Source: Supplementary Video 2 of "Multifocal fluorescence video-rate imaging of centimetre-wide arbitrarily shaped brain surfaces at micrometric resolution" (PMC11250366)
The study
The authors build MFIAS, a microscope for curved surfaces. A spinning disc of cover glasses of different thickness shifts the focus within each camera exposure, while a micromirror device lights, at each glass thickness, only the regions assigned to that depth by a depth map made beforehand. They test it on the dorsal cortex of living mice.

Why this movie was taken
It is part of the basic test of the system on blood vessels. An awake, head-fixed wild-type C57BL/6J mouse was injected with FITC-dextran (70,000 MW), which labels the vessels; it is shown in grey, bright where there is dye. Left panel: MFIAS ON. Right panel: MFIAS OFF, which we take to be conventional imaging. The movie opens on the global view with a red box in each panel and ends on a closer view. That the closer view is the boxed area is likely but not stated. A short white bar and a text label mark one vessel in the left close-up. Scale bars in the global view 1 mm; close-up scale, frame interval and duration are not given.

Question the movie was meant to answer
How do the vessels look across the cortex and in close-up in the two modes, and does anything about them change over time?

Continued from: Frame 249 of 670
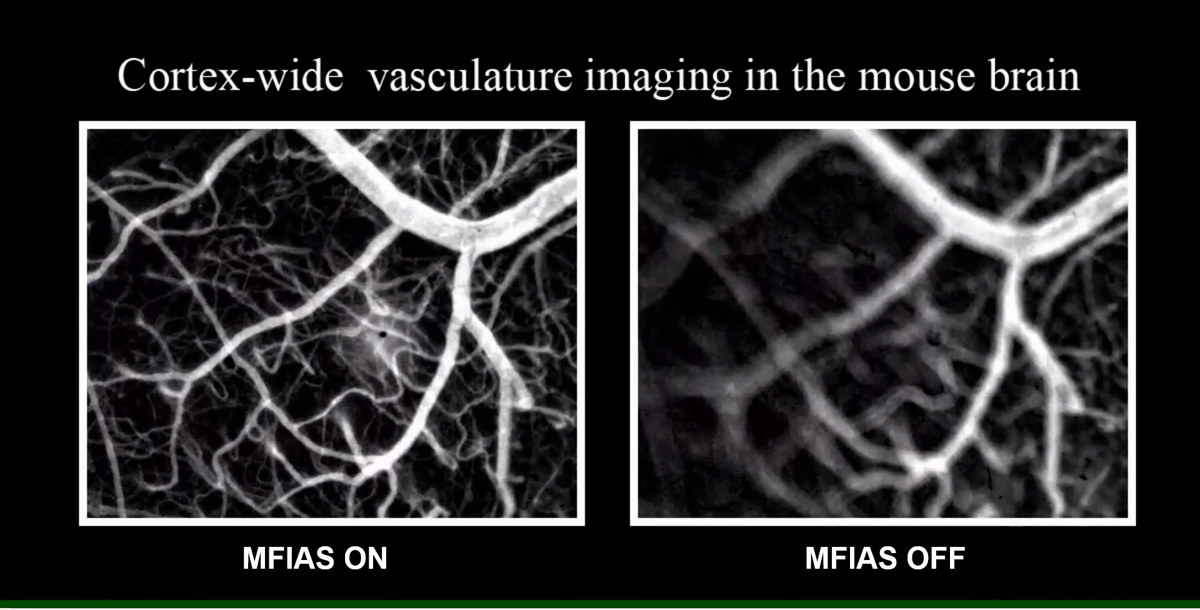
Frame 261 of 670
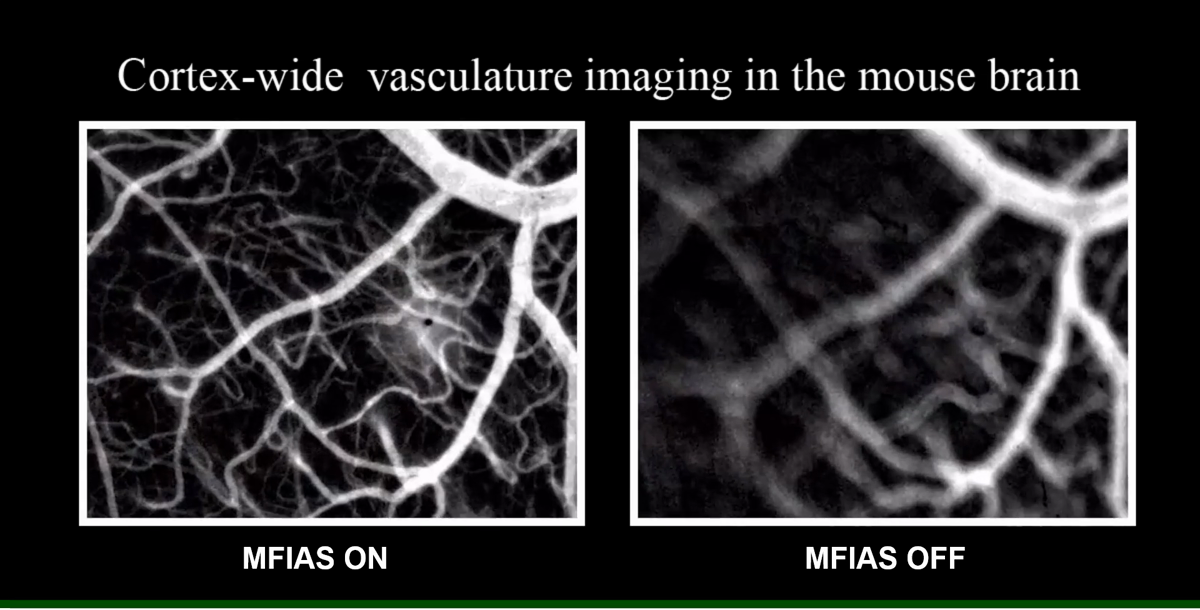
A winding vessel runs from the hazy patch's lower edge to the long, thin lateral vessel and seems to end there. If that contact is a true junction, blood may pass between the knot and this vessel, in or out depending on whether it is an arteriole or a venule. Flow direction, which would decide, is not visible.

The patch's dark centre is now plain in both modes, crisp with MFIAS and blurred without, so it probably blocks light. A speck on the surface is the simplest reading. A pigment cell is less likely: C57BL/6 meninges do contain melanocytes, but these were found around the olfactory bulbs, between cerebellum and cortex and at the skull base, not over the lateral dorsal cortex (PMC4658736).

The circulation is still the same held instant, enlarged by about a fifth. The trunk's blunt-tipped side branch is cropped, not emptied, and neither dilation nor leakage could show.

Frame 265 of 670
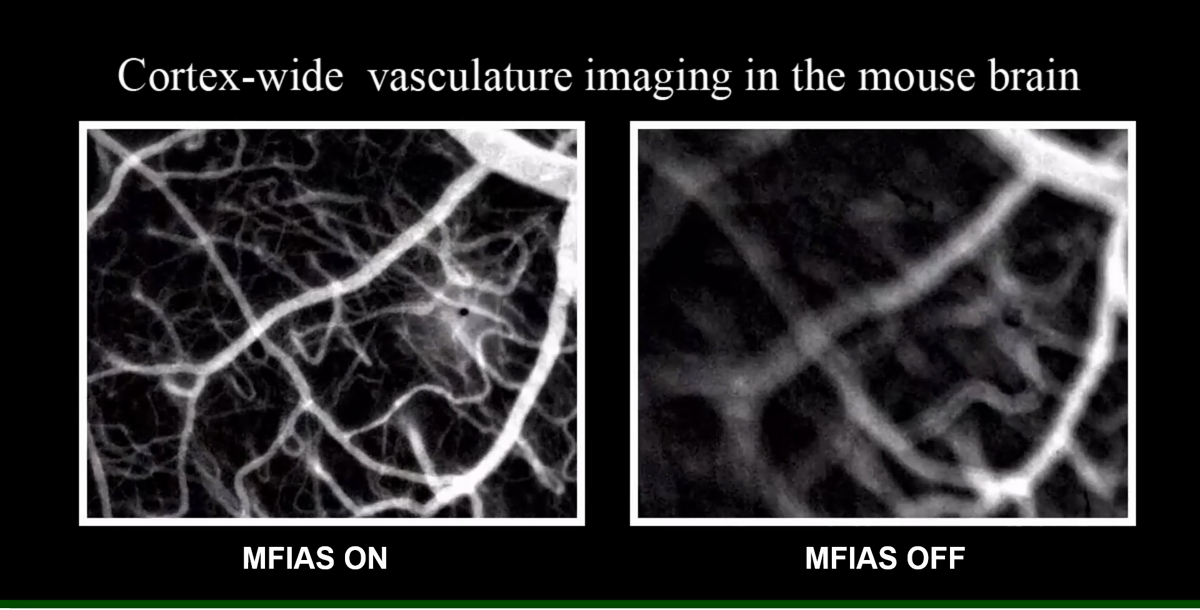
The hazy patch may connect to the veins as well as to the long, thin vessel. In the MFIAS view a hooked vessel leaves it and sends two arms toward the trunk's lower branch. The lower arm seems to end at that branch's edge, as a venule draining into a vein would. The upper arm seems to continue as a faint strand on the far side, so it more likely passes over or under. If the lower contact is a true junction, the knot probably drains at least partly into the trunk, leaving the winding vessel as a possible supply. Without visible flow direction, that circuit remains a guess.

The circulation is still the same held instant, enlarged by roughly an eighth, and the main trunk is cropped, not emptied. The patch and its dark spot grow only in step with their surroundings, which says nothing about leakage.

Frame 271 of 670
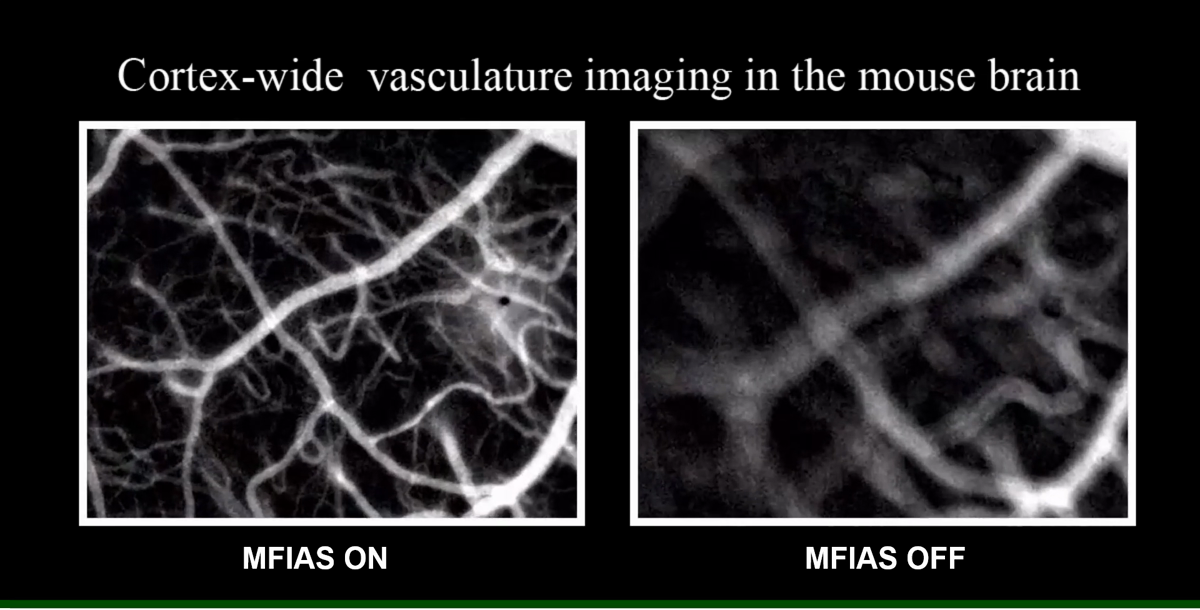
Branch geometry adds a clue about the long, thin vessel. Just medial to its crossing with the lateral tributary, a side vessel meets it at a bright node, and farther on the winding vessel from the hazy patch meets it too. If both contacts are true junctions, both forks open medially, as expected of an arteriole distributing blood from the lateral side, where middle cerebral artery branches enter. A venule draining laterally would fit equally well, but one draining into the trunk's lower branch fits less well. This modestly supports an arterial supply to the knot; without flow direction it stays unproven.

The circulation is still the same held instant, enlarged by roughly an eighth, with the trunk's lower branch cropped, not emptied. Neither dilation nor leakage could show.

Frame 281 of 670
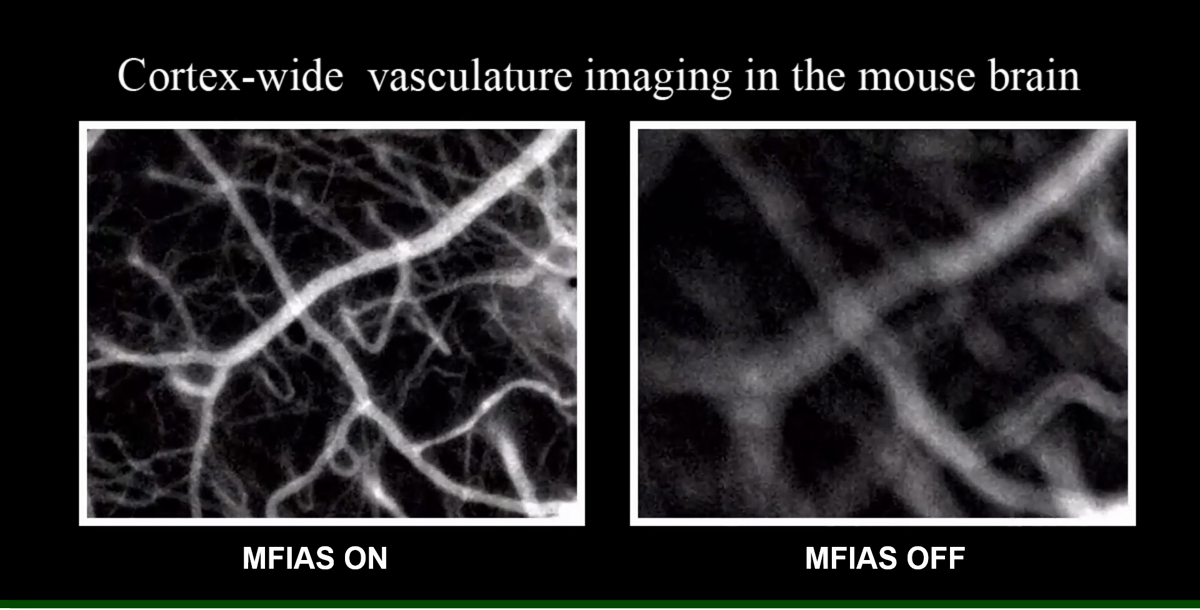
Opposite branching suggests that an artery and a vein cross here. In the larger MFIAS view two vessels converge at the lateral tributary's lateral end and it runs on medially, as a vein gathering blood would, whereas the forks on the long, thin vessel open medially. However, the thin vessel looks no wider lateral to the crossing than just beyond it, which gives no extra support for a lateral supply.

Below the winding vessel, a stout vessel stays bright near the trunk's lower branch but blurs into a fan of haze and fine strands at its other end. It is probably a venule rising out of focus from deeper cortex; a diving arteriole overlapping the vein could look similar.

The circulation is still the same held instant, enlarged by roughly a fifth, with the hazy patch now cropped at the edge. It has shown no elapsed time since the zoom began, so the stability of calibre and of the patch is still untested.

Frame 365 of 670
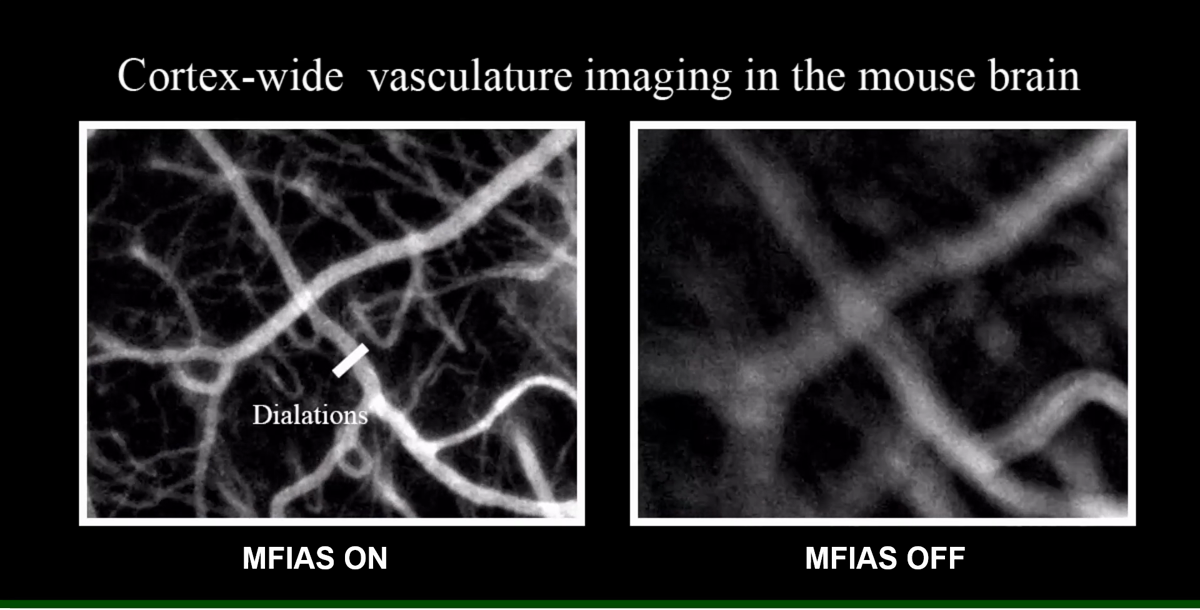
The long, thin vessel dilates, along with the side vessel that leaves its bright node and the winding branch that reaches the hazy patch: the first clear response of the circulation. The zoom ends, the view goes live at about frame 300, and widening begins near frame 330. By the end of the interval the stretch medial to the crossing is about a fifth wider, by the scale bar from roughly 30 to 36 µm with blur included, the lateral segment about a quarter and the side vessel about a third. The side vessel and winding branch lead, and the lateral segment follows. All brighten, as a deeper plasma column should in wide-field.

The lateral tributary they cross keeps its width to within 1–2% and dims by about a tenth, so a focus or scale change is unlikely. This selectivity strongly supports an arteriole crossing a vein and makes a link between venous tributaries unlikely. In awake mice, pial arteries widen by about 20% during running and veins by less, more slowly (PMC4181491). The smooth muscle is probably relaxing along the connected vessels, perhaps driven by neural activity or arousal, but no stimulus is shown. Without MFIAS they brighten together but are too blurred for reliable widths. The authors' label also reads this as dilation.

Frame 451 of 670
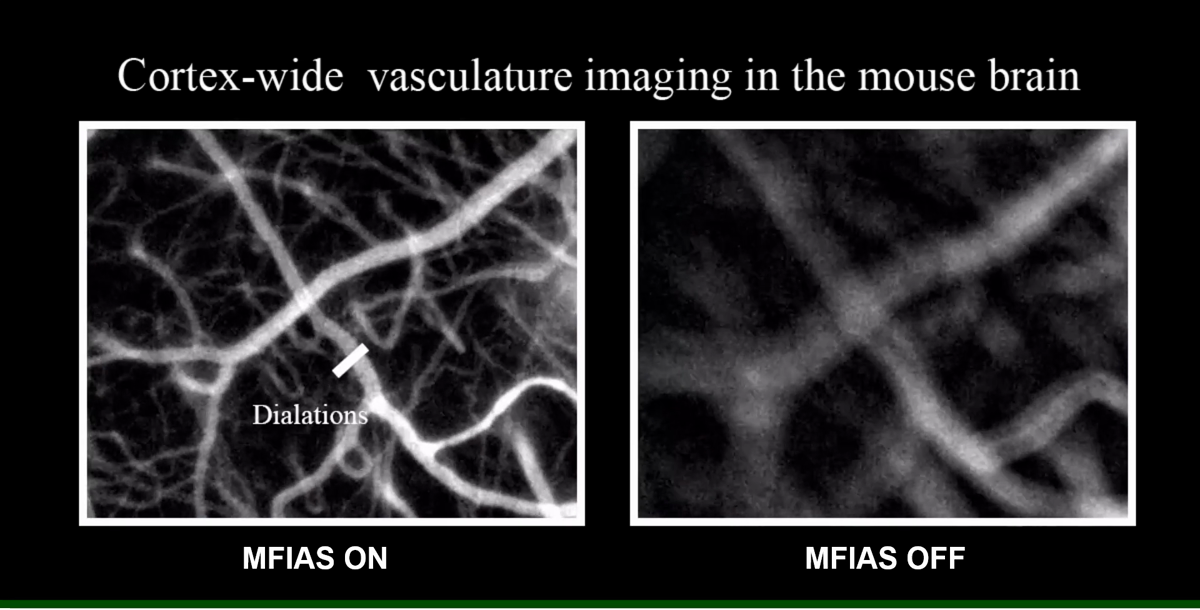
The arteriole widens further, reaches its peak, then begins to narrow. Between about frames 385 and 430 the stretch medial to the crossing is 20–25% wider than before the response, the lateral segment 30–40% and the side vessel about 35%, with the winding branch up by 20–27%. From about frame 430 they slim: by frame 451 the medial stretch and side vessel are only 10–20% above their starting width, while the lateral segment still holds about 30%. The lateral segment also rose last, so it lags the smaller branches both ways. If blood enters laterally, this would fit dilation conducted upstream, as sensory-evoked dilation does in awake mice (PMC7481125).

The crossing vein stays within about 3–4% of its width and regains some brightness as the arteriole narrows, which argues against dye loss or dimmer illumination. The smooth muscle is probably regaining tone after relaxing.

The tissue also jolts briefly at frames 381–409 with MFIAS, by up to about 5 µm and unequally across the field. The mouse probably moved, which is compatible with arousal or movement but starts after the dilation, so it cannot have triggered it by itself. The fine mesh and the edge of the hazy patch stay stable, so the dilation brings no visible dextran leakage.

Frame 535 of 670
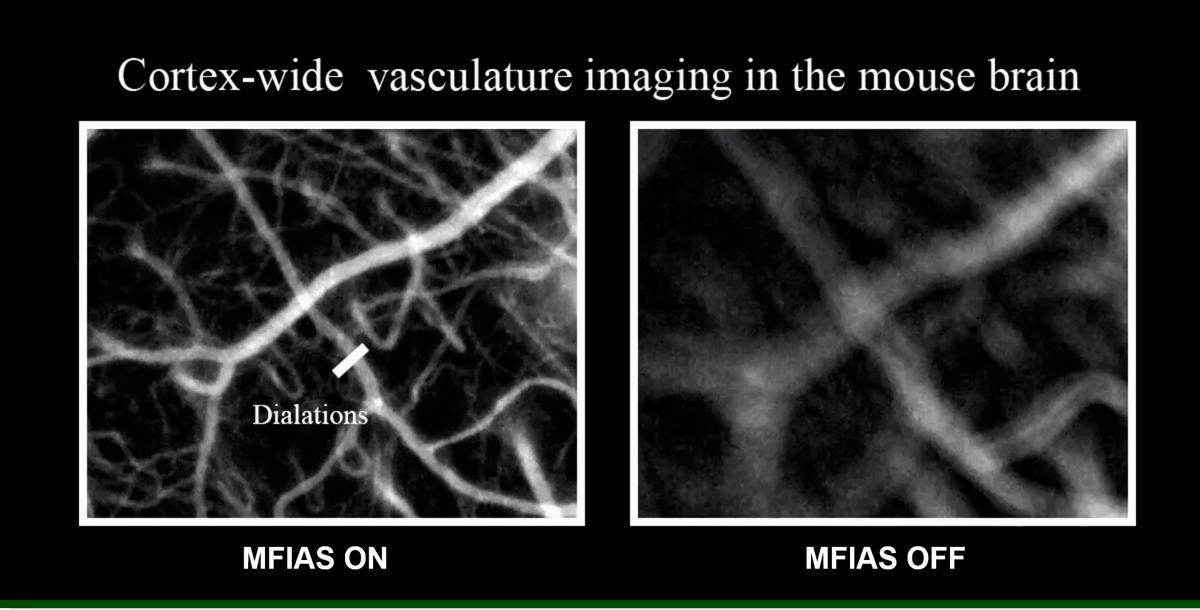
The arteriole constricts back to its starting calibre. By about frame 495 its medial stretch and winding branch are within a few percent of the width they had before the response, and the side vessel and lateral segment follow. By frame 535 the medial stretch and both branches are slightly narrower than at the start, by roughly 3–10%, a small undershoot. The lateral segment only regains its starting width. In all, the vessels lose about 15–25% of their width within this interval, mostly in the first half. The crossing vein keeps its width and becomes about a tenth brighter, so dye loss or an overall focus shift is unlikely.

Smooth muscle along the connected arterial path is probably contracting again as calcium rises and myosin re-engages, while the vein, with little muscle, stays passive. Because resistance rises steeply as radius falls, this should reduce flow into the arteriole's territory if pressure holds, but flow is not visible. Without MFIAS the arteriole also dims, then brightens again between about frames 500 and 535. No widening with MFIAS matches this, so it may be focus, or the two views may not show exactly the same moments. A single dilation and return fits vasomotion or a fading neural or arousal response.

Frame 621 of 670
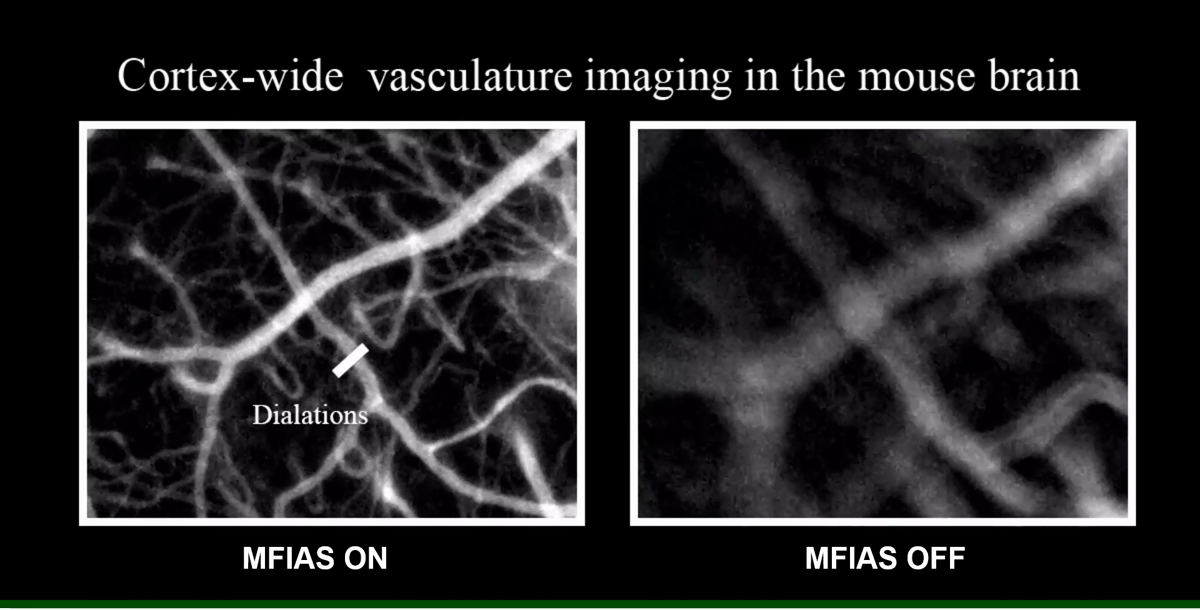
The arteriole recovers from its slight over-constriction and settles. With MFIAS its medial stretch and both branches stay a few percent below their starting width until about frame 570, then widen slightly, by roughly 3–10%, to within about 6% of it by frames 600–620. The smooth muscle has probably reached a steadier resting tone, where calcium-driven contraction and the blood pressure stretching the wall balance each other. Without MFIAS the same vessels dim over the first part of the interval and then level off, but they are too blurred there to show whether they narrow.

No second dilation is seen with MFIAS, so that view has so far shown one dilation and constriction. Rhythmic vasomotion would need repeated cycles, so a single transient, perhaps driven by neural activity or arousal, fits at least as well.

The crossing vein stays unchanged in width. Some fine vessels beside the lateral segment of the arteriole look crisper, but this comes and goes between frames, so a small focus or brain-motion change is likelier than newly perfused capillaries. No dextran leakage appears.

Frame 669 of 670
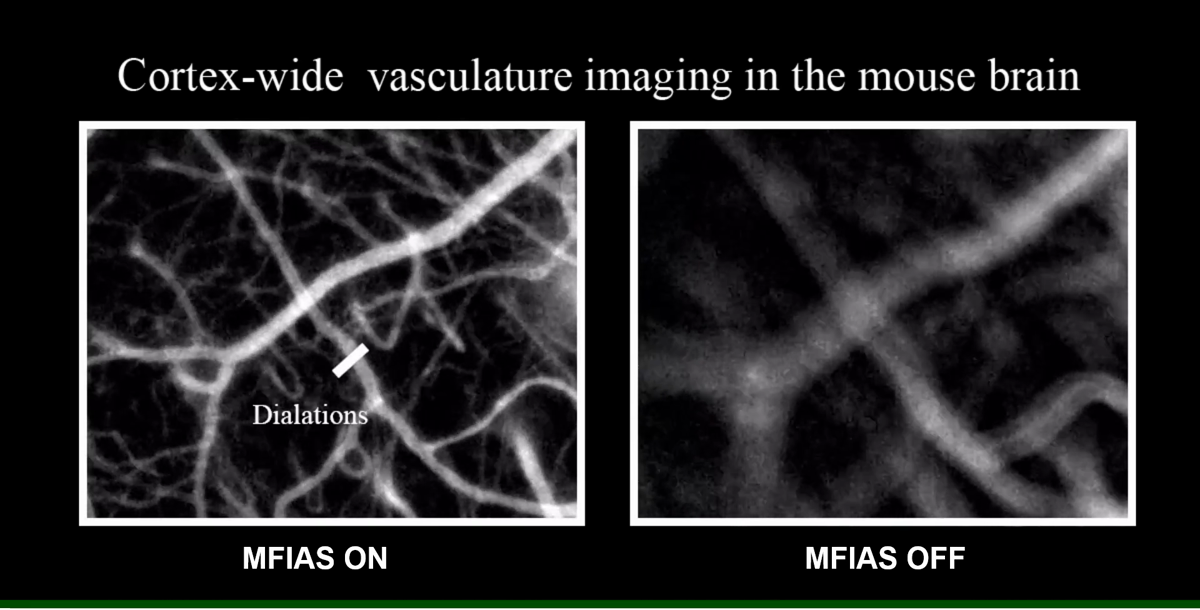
The arteriole holds its resting calibre to the end of the movie, with no second dilation. With MFIAS its medial stretch and both branches end within about 6% of the width they had before the response, and the lateral segment within about 3%. The brightness without MFIAS wavers but shows no lasting trend. The smooth muscle has probably held a steady tone since the constriction levelled off.

Overall, the arteriole and its two branches dilated, peaked and returned together while the vein they cross kept its width. That selectivity points to active control by arterial smooth muscle rather than a passive change affecting all vessels. The smaller branches led and the lateral segment lagged, which suggests a response spreading along the vessel wall rather than one pressure change felt everywhere at once. One transient cannot separate slow vasomotion from a response to neural activity or arousal: the timescale is unknown, and neither neural activity nor behaviour is shown. The fine mesh stays filled and no dextran visibly spreads into the parenchyma, so the diameter change brought no detectable barrier leakage.

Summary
Dye-labelled plasma fills the cortical circulation throughout, from pial vessels to the fine mesh. Large trunks, probably veins, drain to the midline sinus. Arterial smooth muscle sets the calibre of the vessels that supply the cortex. Through frame 171 the live global view shows no calibre change, only slow brightness drifts. From about frame 177 to 299 one instant is held and enlarged, so this stretch shows anatomy but cannot test dilation or leakage. The live close-up starts near frame 301. From about frame 330 one long, thin vessel, its side vessel and its winding branch widen. They peak at frames 385–430, 20–25% wider medially and 30–40% laterally, while the vein they cross keeps its width. This marks the thin vessel as probably an arteriole whose smooth muscle relaxed. Narrowing starts near frame 430. Starting width is regained by about frame 495, slightly later in the lateral segment. A slight undershoot follows, fading by about frame 600, and calibre then holds to frame 669. Renewed muscle tone probably explains the return. No dextran visibly spreads into the parenchyma in the live stretches, though a filtered background could hide a diffuse leak. All times are frame numbers, as real duration is unknown.

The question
Largely answered. Frame 1 shows clearly that lateral cortical vessels are crisp with MFIAS and faint without it, while medial vessels are readable in both. Frames 249 and 281 show the same contrast close up: MFIAS separates fine branches that otherwise blur together. The continuous zoom ends on the boxed territory. Something does change: frames 281, 365, 451 and 535 show one arteriole and its branches dilate and return beside a vein of unchanged width, agreeing with the authors' label. Carrying the scale bar through the zoom, the medial stretch widens from about 30 to 37 µm, blur included. With MFIAS the widening can be measured; without it the vessel mainly brightens, and its blur hides the width. Cause, real speed and blood flow remain unanswered.

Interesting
1. The side vessel and winding branch start to dilate first and the lateral segment last, reaching half of its rise 10–20 frames later and also recovering later. If blood enters laterally, this could be dilation conducted upstream along the wall, as in sensory-evoked responses of awake mice (PMC7481125). I am confident of the selectivity, fairly confident of the order, but not of the cause or flow direction. Timed diameter and red-cell flow traces at several points, alongside neuronal calcium imaging and pupil or whisker recording, could test it. The brief tissue jolts at frames 381–409 suggest the mouse moved, but only after dilation began.

2. The crossing vein dims by about 10–15% while the arteriole is wide, without changing width, and recovers as the arteriole narrows. Extra red cells absorbing light or a display effect could both explain it. Also, without MFIAS the arteriole brightens a second time near frames 500–535 with no matching change with MFIAS, so the two views may not show the same moments. Confidence in either cause is low; raw, time-stamped data from both modes would settle them.

3. A hazy knot of fine vessels surrounds a dark spot seen in both modes (frames 249 and 261). It could be a dense capillary or dural cluster under a light-blocking speck; a pigment cell is less likely, since a survey of C57BL/6J meninges did not find them over the lateral dorsal cortex (PMC4658736). I am fairly sure it is vascular, but unsure of its layer. A two-photon depth stack, brightfield imaging and later dextran-leak imaging would help.

